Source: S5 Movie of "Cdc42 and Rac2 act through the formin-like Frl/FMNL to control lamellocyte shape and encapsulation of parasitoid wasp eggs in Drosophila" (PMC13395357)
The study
Lamellocytes are large, flat Drosophila blood cells that appear after parasitoid wasps lay eggs in fly larvae, and help enclose the egg. The authors study their shape, stiffness and cytoskeleton, and test candidate actin regulators by RNAi and mutants.

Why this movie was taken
It is part of the basic description, without knockdown, of blood cells on the parasite itself. A wasp egg (the caption says larva; Leptopilina boulardi) was dissected from an infested second-instar fly larva and filmed ex vivo in culture medium by spinning disk microscopy. The fly carries two reporters: msn-mCherry (magenta, cytoplasmic; lamellocyte lineage) and eater-GFP-NLS (green, nuclear; plasmatocyte lineage, the macrophage-like cells). Overlap of strong signals looks white or pale. Panels, left to right: merge with brightfield, fluorescence, brightfield. Yellow arrows and text were added by the authors. The printed clock runs from 00:00 to 10:30 h:min over 22 frames, so about 30 min per frame if evenly spaced. Scale bar 20 µm.

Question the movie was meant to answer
Which blood cells are found on the wasp egg, and how do they behave over time?

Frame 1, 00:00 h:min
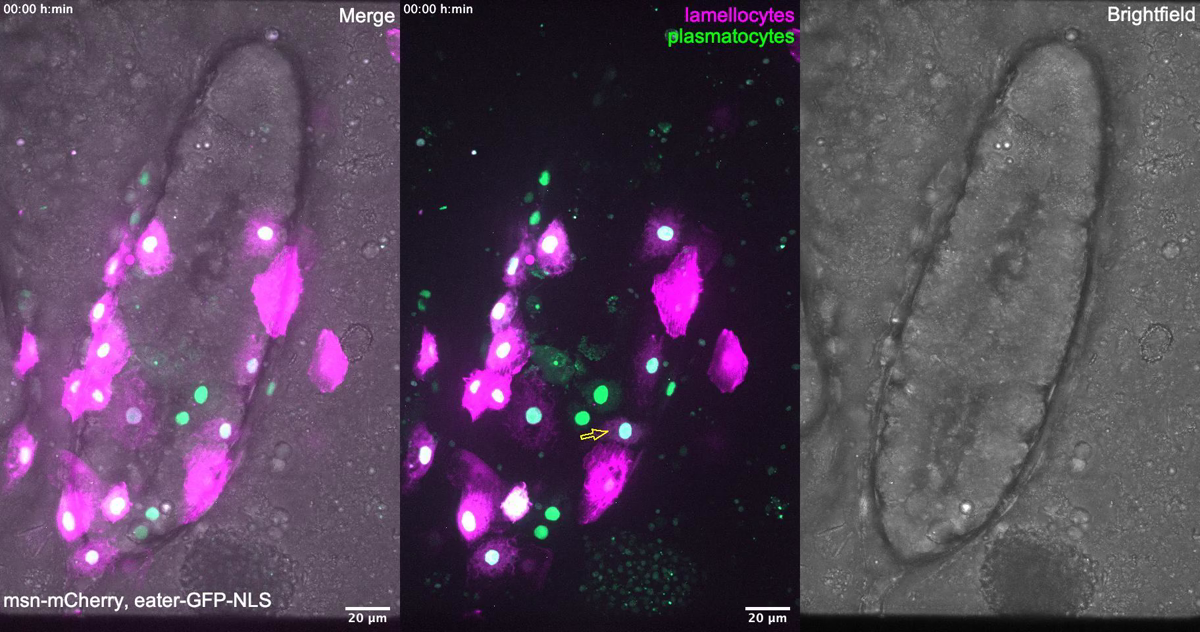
A fly larva's cellular defence against a wasp egg is filmed here at an early, incomplete stage. The egg is too large to engulf, so the host walls it off: in other work, plasmatocytes attach first, then lamellocytes flatten over them, join into layers and help seal and melanize the capsule. Lamellocytes can arise from lymph gland progenitors or from plasmatocytes that change fate. The two reporters follow this: eater-GFP marks plasmatocyte nuclei, msn-mCherry fills cells of the lamellocyte programme. The movie asks which of these cells sit on the egg and how they behave over hours, outside the larva and without new recruits from the blood.

Blood cells so far cover the egg only in patches, mostly along its flanks and one half, leaving the other end nearly bare, and brightfield shows no obvious melanin. Three states coexist. Some cells have eater-GFP nuclei and no clear msn signal, as expected of plasmatocytes. A few broad, angular cells are strongly msn-positive with little nuclear GFP, as expected of mature lamellocytes. Many carry both, at varied msn levels; the arrowed cell has a strong GFP nucleus in faintly msn-positive cytoplasm. These are probably plasmatocyte-derived intermediates, although stable GFP may outlast eater expression. Fringed, streaked edges suggest actin-rich spreading, but movement cannot yet be judged.

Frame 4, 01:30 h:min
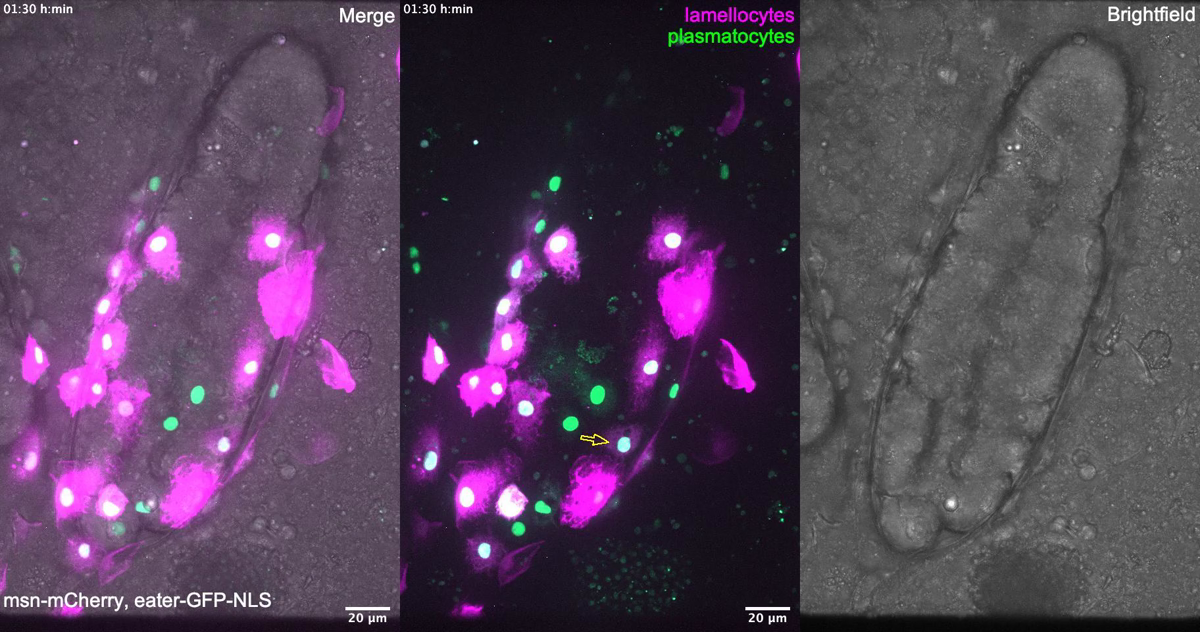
The blood cells already on the egg remodel their edges and tighten their fit more than they travel. The two big lamellocytes on one flank keep their places while their margins shift from fringed to ruffled and lobed, probably through actin turnover in their lamellipodia. Along the egg's outline between them, two thin msn-positive profiles lengthen: a tail below the upper lamellocyte and a separate spindle with a faint GFP-positive nucleus beside the lower one. Both are best read as flat cells seen edge-on as they wrap the curved side. The lamellocyte lying off the egg instead folds into a narrow crescent, as if it had little to hold on to.

Two double-positive cells roughly double their msn signal around the nucleus, consistent with continued lamellocyte differentiation, though one also draws in, which would concentrate mCherry. The arrowed cell stays dim. Most nuclei shift 5 µm or less, but that of a double-positive cell at the covered end moves about 10 µm. An msn-positive cell beside the nearly bare end, a faint blur at 00:00, sharpens without much travel, so it probably settles into focus or brightens in place. The parasite's contour becomes lobed at the covered end, perhaps from embryonic movement or development, and there is still no obvious melanin.

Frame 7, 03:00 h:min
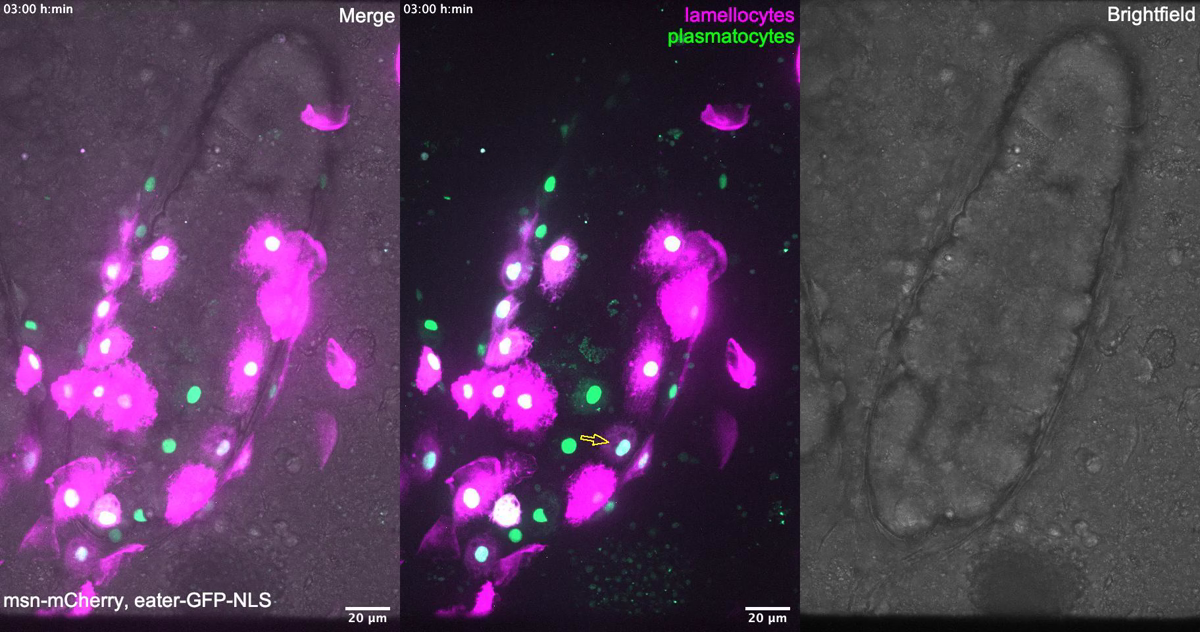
The lamellocyte-lineage cells keep spreading in place and start to meet, so coverage becomes more continuous locally, though the far end stays nearly bare. On one flank, a double-positive cell reaches full msn brightness around 02:30 while widening into a fringed disc that joins two neighbours. Two double-positive cells on the other flank also gain msn over these 90 minutes, whereas the arrowed cell stays level and a vacuolated double-positive cell dims. Because the gain is cell-specific and comes with spreading, reporter accumulation fits better than a general focus change or simple concentration, although an overlapping lamellocyte could add to the disc. In other work with the same reporters, plasmatocytes switch on msn directly on L. boulardi eggs (PMC4945071).

Thin ruffled veils also unfold beside the large lamellocyte and over a double-positive cell at the covered end; they may be those cells' own lamellae, probably actin-rich, or overlapping lamellocytes. The spindle-shaped cell's GFP-positive nucleus is now sharp.

One GFP-only plasmatocyte shifts about 10 µm without gaining msn, so differentiation is not synchronous. The cell near the bare end brightens and cups across the parasite's edge, suggesting attachment. No melanin is evident.

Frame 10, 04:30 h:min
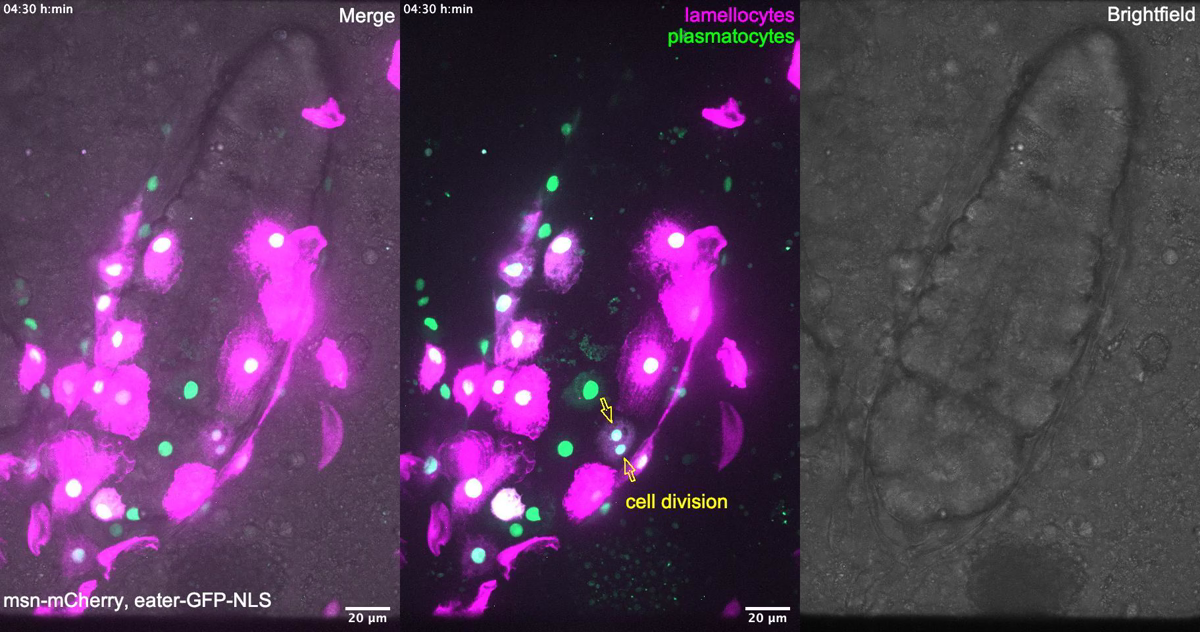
The arrowed double-positive cell divides its nucleus while on the parasite, so this intermediate has not left the cell cycle. At 03:30 its compact eater-GFP nucleus is lost and GFP fills the rounded cell, as expected when the nuclear barrier opens in mitosis; a faint bar lies along the axis on which the nuclei will part, perhaps the spindle. By 04:00 two small nuclei have formed about 8 µm apart, and by 04:30 they are brighter, probably as they re-import GFP-NLS, and have drawn in to 6.6 µm. Both lie in one faintly msn-positive cytoplasm, so cytokinesis is not visible. In other work, plasmatocytes and double-positive lamellocytes divide on the egg, whereas mature lamellocytes do not (PMC4945071); division here could add cells without recruitment from the blood.

Nearby, a strongly double-positive cell spreads a wider, streaked lamella. The spindle-shaped cell and the lamellocyte tail now form a continuous strand along the flank, by contact or overlap.

The parasite's trunk becomes serially lobed, with a deep furrow before its rounded end, suggesting a segmented, living parasite that may be contracting. Its body also draws back from a thin outer layer at the covered end. The far end stays nearly bare, without melanin.

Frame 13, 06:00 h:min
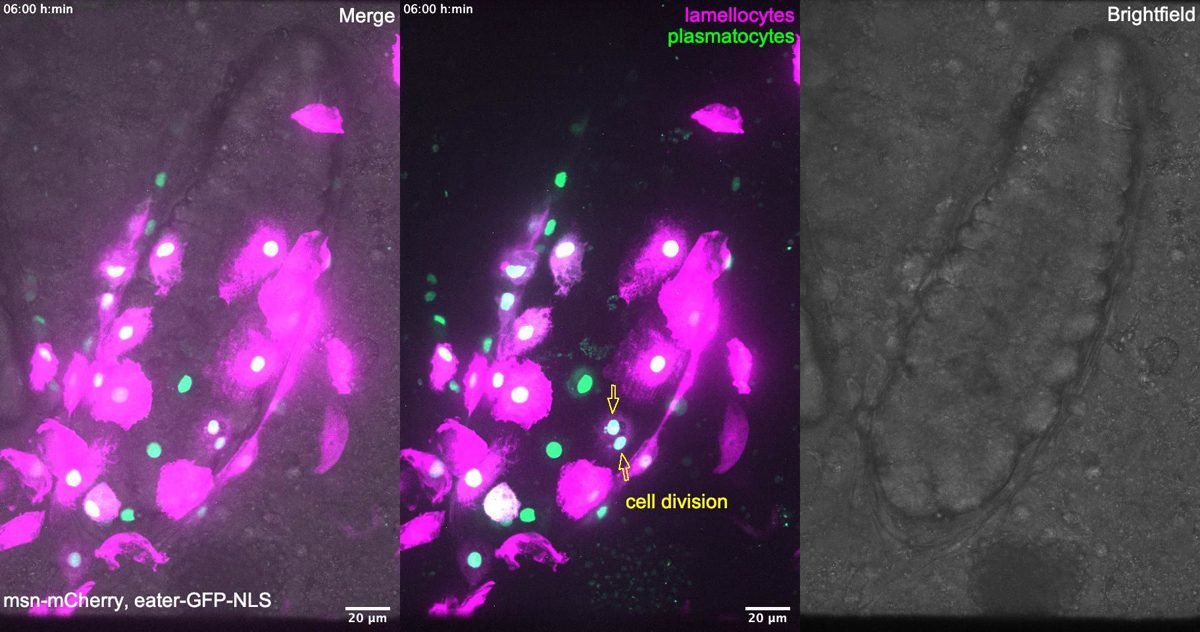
The lamellocyte-lineage cells redistribute their lamellae rather than travel. On one flank, the fringed double-positive cell withdraws membrane from its contact with the large lamellocyte and extends a ragged sheet toward the parasite's midline, becoming polarized by 05:30. The veil beside that lamellocyte fills in until the border between them is lost, so one stretched cell and two overlapping ones look alike; the tail thickens along the contour. This probably reflects local protrusion and retraction, with adhesion holding the cell bodies. Off the covered end, a narrow msn-positive cell opens into a flat sheet, and the cupped cell near the bare end flattens too, so narrow profiles can be folded or tilted lamellocytes.

At the covered end, a rounded, strongly double-positive cell enlarges and meets a GFP-only plasmatocyte, whose nucleus is partly overlapped and dimmer by 06:00. This could be overlap or the start of uptake.

The divided cell's nuclei enlarge slightly, consistent with GFP-NLS re-import, but stay adjacent in one faint msn halo, with tiny GFP bodies beside one by 05:30. Attached daughters and a binucleate cell both remain possible. The parasite's deep furrow fades by 06:00, favouring reversible body movement. The remaining GFP-only plasmatocytes gain no msn, without visible melanin.

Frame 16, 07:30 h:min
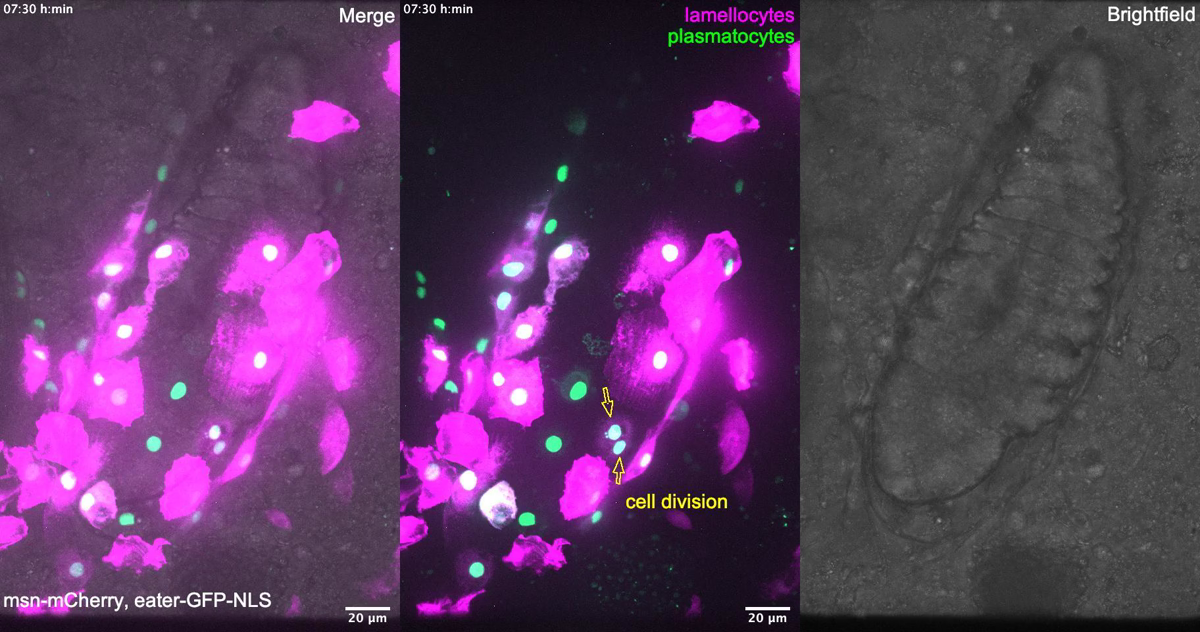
The lamellocyte-lineage cells bridge gaps on the parasite by sending out thin lamellae while their nuclei stay almost in place. On one flank, a vacuolated double-positive cell draws its margin into a tapering process that meets its neighbour by 07:30; contact is clear, a stable junction is not. On the other, the lower double-positive cell spreads a streaked sheet some 5 µm farther toward the midline, as its upper neighbour partly withdraws its ragged one. Protrusion and retraction thus run side by side, probably through local actin turnover and adhesion. At the covered end, a broad msn-positive disc, distinct from the double-positive cell beside it, shifts to touch a narrow lamellocyte on the flank.

The rounded double-positive cell now closes over the plasmatocyte beside it. From 06:30 a pocket poor in both reporters opens in its cytoplasm around the plasmatocyte's nucleus, whose GFP weakens until only a dim patch remains by 07:30. Simple overlap should not hollow the cytoplasm, so engulfment or deep indentation is more likely.

The parasite's trunk sharpens into transverse folds and the step beside its rounded end returns, while a wide gap separates that end from the thin outer layer. The divided cell's nuclei stay paired, leaving cytokinesis unresolved, and no melanin is evident.

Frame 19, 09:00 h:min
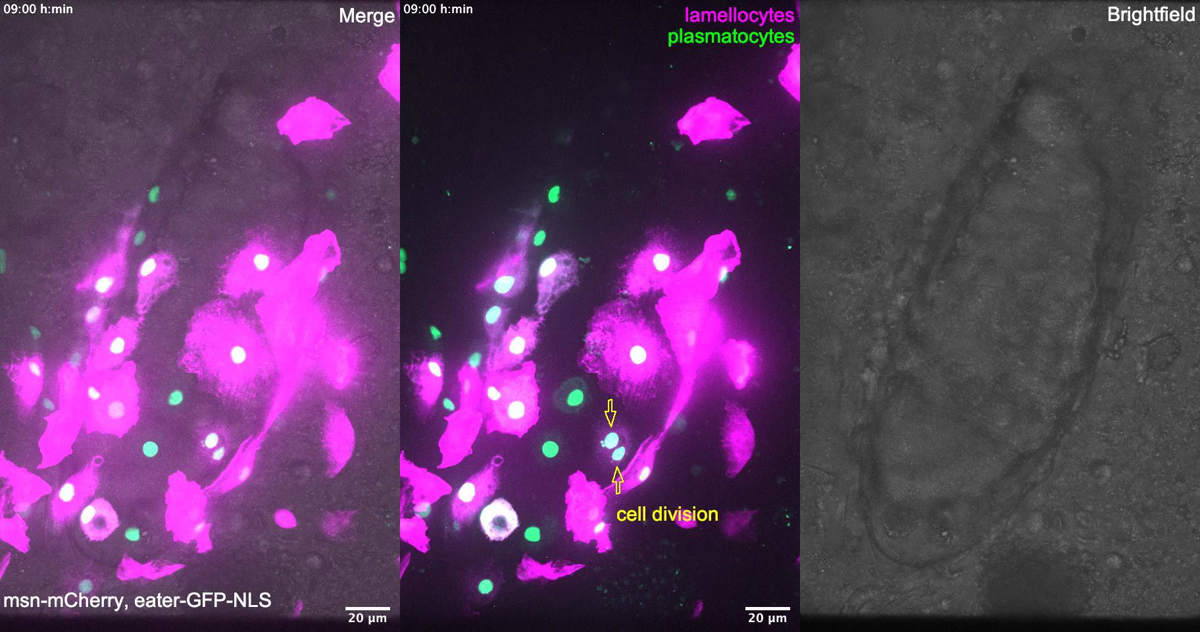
The lamellocyte-lineage cells keep extending over open parasite surface while others refold, so the cover is rearranged more than it is enlarged. The lower double-positive cell now translocates: its nucleus moves about 11 µm toward the midline relative to its neighbours, catching up with a front that had gone ahead of it. Its leading margin is a loose, brightening mesh, probably thin, adhesive lamella, and it overruns a speckled GFP-positive remnant that may be cell debris.

The vacuolated cell stays joined to its neighbour for the full 90 minutes, strengthening the case for adhesion. The spindle-shaped cell also reaches the lamellocyte below it with fine threads. At the covered end, the disc-shaped lamellocyte pulls off the double-positive cell by 08:00, becomes continuous in outline with the narrow lamellocyte and then folds. The rounded cell's pocket becomes a dark hole ringed by its cytoplasm, with only a dim GFP trace, as expected if the engulfed plasmatocyte is being degraded, although this is not tested.

The divided cell's nuclei remain paired five hours after separating, with the small GFP bodies, possibly micronuclei, still beside one; a binucleate cell is more plausible, but attached daughters are not excluded. The trunk folds fade in brightfield, but possible focus drift prevents reading this as development. No melanin is evident.

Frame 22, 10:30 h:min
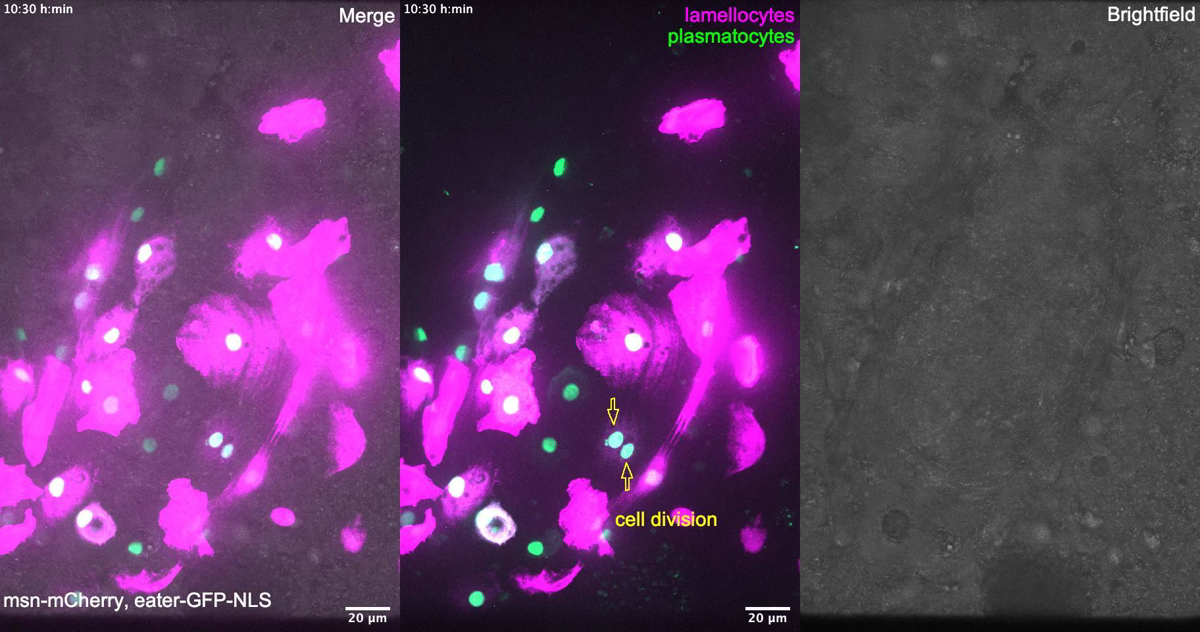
The blood cells end the movie still reshaping an open, patchy cover, not sealing it. The lower double-positive cell keeps moving toward the midline as a unit: its nucleus gains about another 5 µm on its neighbours by 10:00, while its front stays some 25 µm ahead of the nucleus and the loose mesh fills in. By 10:30 curved bands mark its side facing the large lamellocyte. Since mCherry fills cytoplasm, these are probably thickness ridges or pleats, perhaps over contractile actin, although they appear with a focus shift. The same flank's broad sheet now shows a notch across its outline, so it is probably two overlapping lamellocytes. The tail resolves into parallel strands reaching the spindle-shaped cell, which suggests a stretched or folded contact. On the opposite flank, the joined disc and narrow lamellocyte compact into one blade about 13 µm wide. The vacuolated cell keeps its bridge.

The rounded cell still encloses its hollow, with a small GFP trace inside. The divided cell's nuclei stay paired about 6.5 hours after separating, with the small GFP bodies still beside one. Without a membrane marker, failed cytokinesis is not proven. The GFP-only plasmatocytes still in the open gain no clear msn. The parasite's outline is lost at 10:30 by defocus, not breakdown, so melanization at the very end cannot be judged.

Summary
Fly larvae wall off a wasp egg, too large to engulf, with layers of blood cells. In other work, plasmatocytes attach first and some become double-positive lamellocytes on the egg itself; L. boulardi is mostly melanized only after hatching (PMC4945071). Here the assembly is partial. At 00:00, plasmatocytes (eater-GFP only), double-positive cells and strongly msn-positive lamellocytes sit together on the flanks and one half of the parasite. Through 03:00, three double-positive cells brighten strongly for msn while spreading, as others stay level or dim, consistent with unsynchronized differentiation. Between 03:00 and 04:30, the arrowed low-msn, GFP-positive cell goes through mitosis; its two nuclei remain paired to 10:30. From 05:00 to 09:00, a rounded double-positive cell closes over a neighbouring plasmatocyte, which fades inside a pocket. Lamellocyte-lineage cells extend sheets, form a bridge by 07:30 and stretch strands along one flank, while others fold or withdraw. Local protrusion and adhesion, probably actin-driven, reshape most of the cover, but one double-positive cell moves its nucleus about 15 µm toward the midline after 07:30. The msn-positive share of the covered part rises from about a quarter to a half by 06:00, through brightening as well as spreading, then levels off. The far end stays nearly bare, and no melanin is evident while brightfield remains readable.

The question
The movie answers partly. Three reporter states occupy the parasite: GFP-only plasmatocytes, double-positive cells and strongly msn-positive cells with little nuclear GFP (00:00, still present at 10:30). Their behaviour is clear in outline: plasmatocytes shift without gaining clear msn, and one is probably engulfed (05:00 to 09:00), while lamellocyte-lineage cells spread, overlap, bridge and refold (03:00, 06:00, 07:30, 10:30), and one crawls (07:30 to 10:00). A low-msn double-positive cell divides its nucleus (single at 03:00, paired by 04:30 and at 06:00). Weakly msn-positive cells are followed to strongly msn-positive (00:00 to 03:00), but none starts GFP-only, so full plasmatocyte conversion is only suggested. One parasite, outside its host and drifting out of focus, cannot show how a capsule is completed.

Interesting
1. The divided cell's nuclei draw closer after separating, then stay adjacent for about 6.5 hours, with small GFP bodies beside one from about 05:30. This could mean failed cytokinesis with micronuclei, or attached daughters. Nuclear division is near certain; a binucleate state is only plausible. A membrane marker, anillin and histone reporters would decide.

2. The bridge between the vacuolated cell and its neighbour, and the strands between the lamellocyte tail and the spindle-shaped cell, persist for hours. They may be tension-bearing adhesions that hold the cover together. Contact is fairly sure, tension a guess. Laser cutting, with integrin and myosin reporters, would test it.

3. A rounded double-positive cell at the covered end appears to take in a GFP-only plasmatocyte: they touch near 05:00, a pocket forms around its nucleus from 06:30, and by 09:00 a ring of cytoplasm surrounds a hole with little GFP. Disappearance of the plasmatocyte into the pocket is clear; engulfment is likely, but burrowing or indentation from above or below is possible. Whether it was dying first is unknown. Optical sections, a death dye and a lysosome marker would decide.

